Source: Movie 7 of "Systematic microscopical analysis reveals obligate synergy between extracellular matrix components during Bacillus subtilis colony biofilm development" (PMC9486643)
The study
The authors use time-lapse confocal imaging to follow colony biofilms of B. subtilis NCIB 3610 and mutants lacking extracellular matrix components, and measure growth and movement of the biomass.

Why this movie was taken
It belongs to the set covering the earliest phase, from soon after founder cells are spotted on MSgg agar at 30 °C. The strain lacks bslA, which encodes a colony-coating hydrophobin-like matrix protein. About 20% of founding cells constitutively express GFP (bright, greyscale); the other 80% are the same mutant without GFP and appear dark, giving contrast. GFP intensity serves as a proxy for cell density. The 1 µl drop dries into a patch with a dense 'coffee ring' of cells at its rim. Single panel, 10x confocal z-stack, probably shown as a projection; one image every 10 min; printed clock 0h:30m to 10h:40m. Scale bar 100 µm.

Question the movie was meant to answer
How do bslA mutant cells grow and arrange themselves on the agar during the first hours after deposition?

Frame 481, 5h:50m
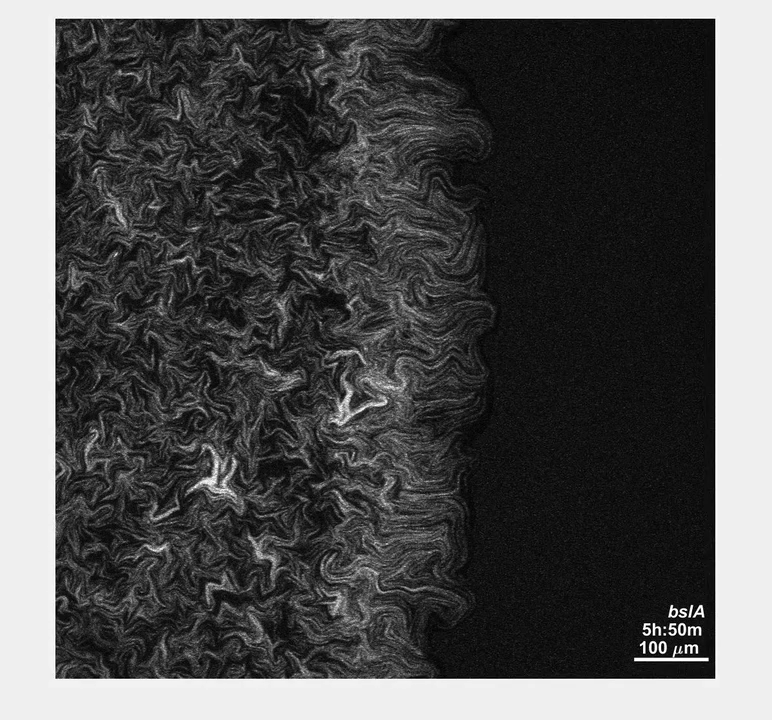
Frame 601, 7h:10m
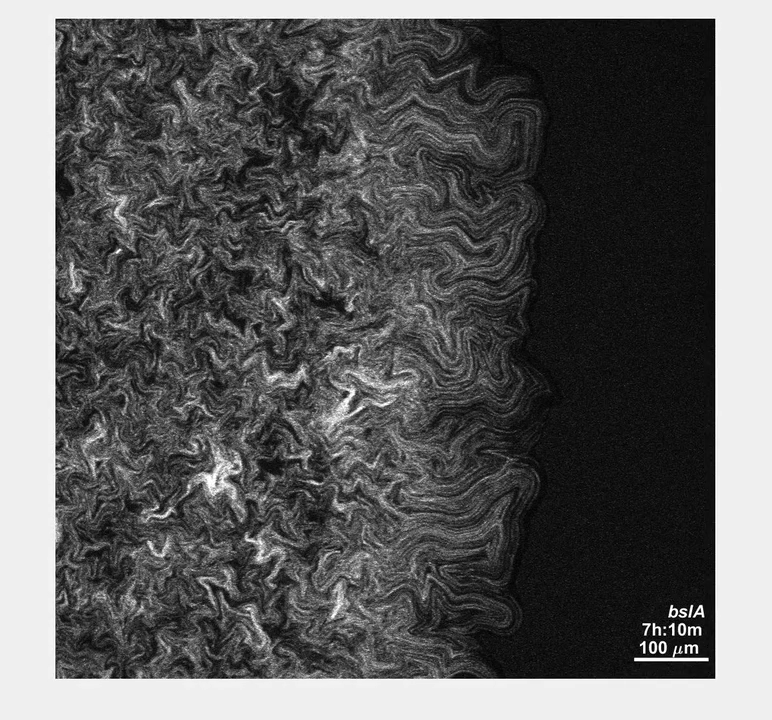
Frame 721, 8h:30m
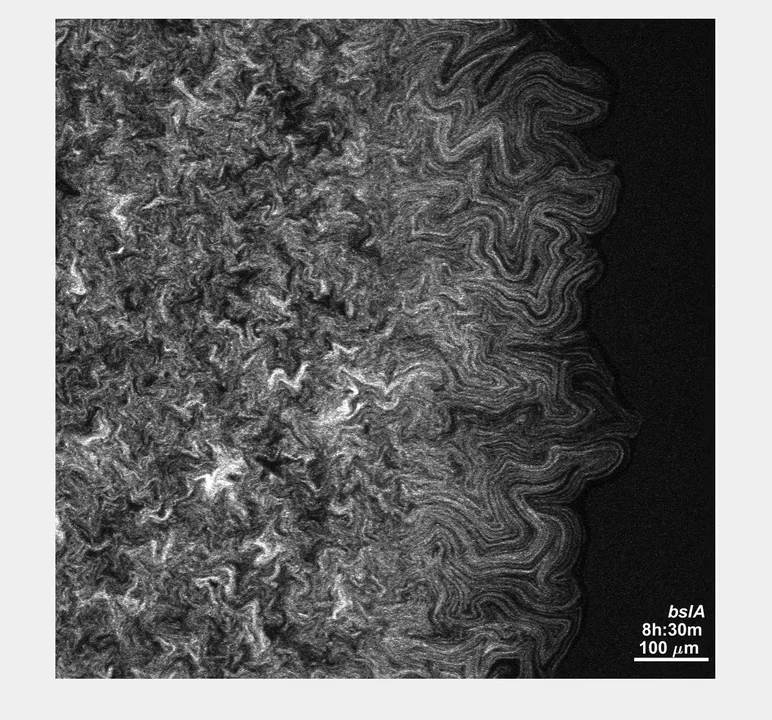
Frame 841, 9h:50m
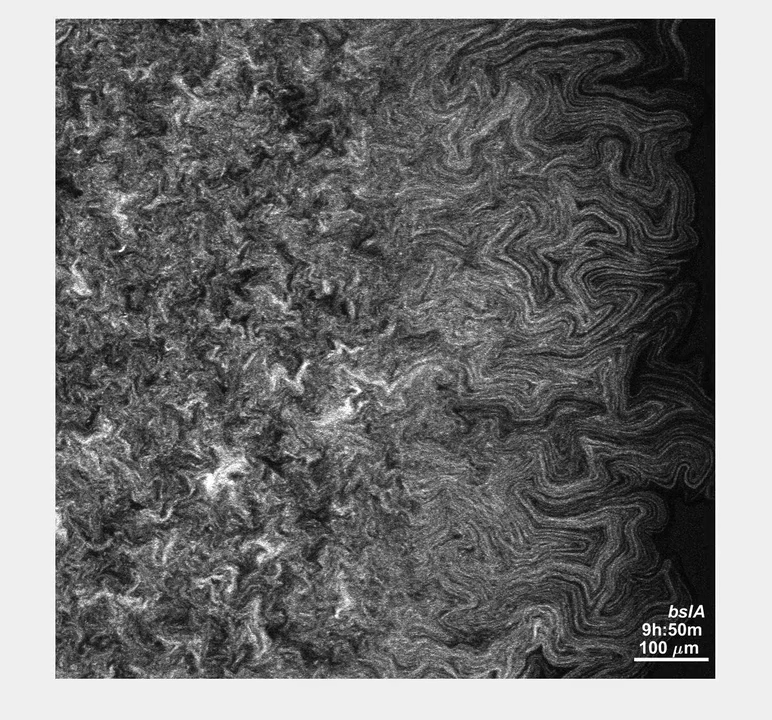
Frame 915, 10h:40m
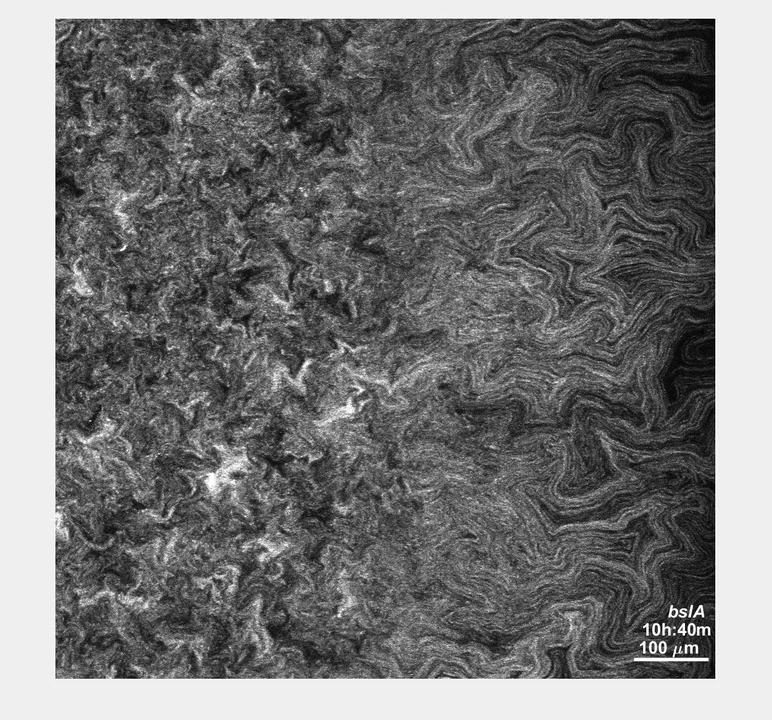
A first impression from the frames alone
Chains seem to lengthen faster than the colony spreads, storing the surplus as folds; this could be where BslA matters. Seen: outward bundles that are fairly straight near 5h50m become deep meanders, V-folds and re-bent hairpins by 9h50m. By the notes' estimates, GFP doubles about every 70 min early on (about 60% per hour as a continuous rate), while the steepest later band extension is about 30% per hour. If growth stays near the early rate, the surplus must go into folds or height. The summary reports straighter chains and faster front advance in the wild-type movie at similar GFP doubling. That movie is not shown here and is a single comparison. Inference: without BslA the edge may meet more resistance, for example through altered wetting, so growth becomes folding instead of spread.

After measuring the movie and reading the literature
Chains outgrow spreading and fold without BslA
In one young bacterial colony lacking the coat protein BslA, chains of cells lengthened along themselves at about the same rate as in one normal colony, but somewhat less of this moved the edge outward and the chains folded more; one colony cannot show that the missing protein is the cause.

Bacillus subtilis leaves the rim of its founding drop as long chains of cells packed side by side. The first reader proposed that in a bslA mutant the chains lengthen faster than the colony spreads, that the surplus becomes folds, and that BslA might matter here.

What cannot be tested comes first: there is one early movie per strain and no complementation, wetting, friction or thickness data. Cause is open.

The folding is real in 1 of 1 early bslA movie. An index close to arc length over chord, checked on synthetic folds, rises in the outer band from 1.59 near 5h30 to 2.31 at 8h, then levels off. At an edge advance of 234-250 um it is 2.22, against 1.51 in the one wild-type and 1.65 in the one tapA movie; at about 90 um the strains do not clearly differ. Added noise does not create the effect.

I then measured stretch from image motion, after recovering imposed stretches. Along the chains all three colonies stretch equally, 0.41 per hour; along the radius bslA stretches 0.26 and the controls 0.335. The excess rises with advance, so it must be compared at equal advance: near 195-214 um it is 0.13-0.15 per hour in bslA, 0.09-0.11 in wild type and 0.08 in tapA. Chains do outgrow radial spread, more so in bslA, but also in the controls. Part of the excess may follow from chains being already tilted.

Several results go against the wider reading. Band GFP rises more slowly in bslA (0.33 per hour) than in the controls (0.44, 0.47), and the early doubling rate used by the reader is not sustained. A packed single layer cannot hide area in folds; sideways compaction, gap closure or height must pay, and bslA does contract more sideways. The bslA rim was dimmer and its edge about an hour late. Its front speeds up while folded. Later, tapA is as folded as bslA, and wild-type stills at 11-13 h are deeply folded. The paper finds that mutant landmarks stray less from the radius than wild type. In favour of a strain difference, a second early wild-type colony in Fig. 2A looks straight, by eye.

The source paper reports slower bslA expansion with normal division time and suggests tighter packing; I found no folding or strain measure, though Methods and the images of Figs 5 and 6 were not seen. Buckling of chains on agar is known, and a tasA mutant with more folded edge loops is the nearest precedent. What is new is a measured case, in one colony.

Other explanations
1. Founder-rim difference: bslA rim dimmer (peak ~10 vs ~16-19 grey levels above background, gain may differ) and ~1 h late. Against: index equal at ~90 um advance. About 0.35 as main cause.
2. Loss of BslA raises edge resistance, alters wetting or stiffness. For: paper's mean expansion 2.54 vs 4.25 um/min with similar division time. Against: no physical measurement; tapA expands as slowly on average without early folding. About 0.25.
3. Colony-to-colony or dish variation. For: n = 1. Against: a second WT colony in Fig. 2A looks straight too, by eye. About 0.4.
4. Stage effect: every strain folds later. For: late tapA, Fig. 3A WT. Against: difference present at equal advance. It removes specificity, not the early gap; at equal advance bslA is also about 1 h older, so age is not separated.
5. Growth deficit: bslA band GFP rises 0.33/h vs 0.44 (WT) and 0.47 (tapA), which speaks against fully equal growth; along-chain strain, however, is equal.
6. Noise: rejected for index and strain. A hidden second layer in the projection is not excluded.

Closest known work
Nearest: PMC4403855 (opened, passages). B. subtilis edge bundles fold; tasA loops 'show more folds' than WT; a model makes folding set migration rate. Same: growing chains fold and a matrix mutant folds more. Differs: tasA, not bslA (no bslA passage returned); sliding medium. 
PMC6533293 (opened, passages): friction with agar drives buckling and edge instabilities in chaining strain 168; same mechanism, no bslA in passages read. 
PMC9486643 (opened): source paper. 
PMC5374384, PMC10905994, PMC5532214: search results only, not opened.
Left as new: along-chain versus radial strain and folding index in one early bslA colony against one WT and one tapA.

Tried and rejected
Simple edge threshold failed in noisy bslA frames; replaced. First flow run returned nothing; faster method with stretch test used. Clock-time matching rejected for edge-advance matching. My first summary of a twofold excess came from windows not matched for advance; narrowed here. In the narrow outermost band at ~140-146 um bslA (1.77) and WT (1.75) do not differ. Folding as a general predictor of slow spread rejected: late tapA index ~2.2 advanced 3.3 um/min, late bslA 3.1. The 60%/h rate as chain growth rejected. Searches found no bslA chain-folding paper, in titles and abstracts only.

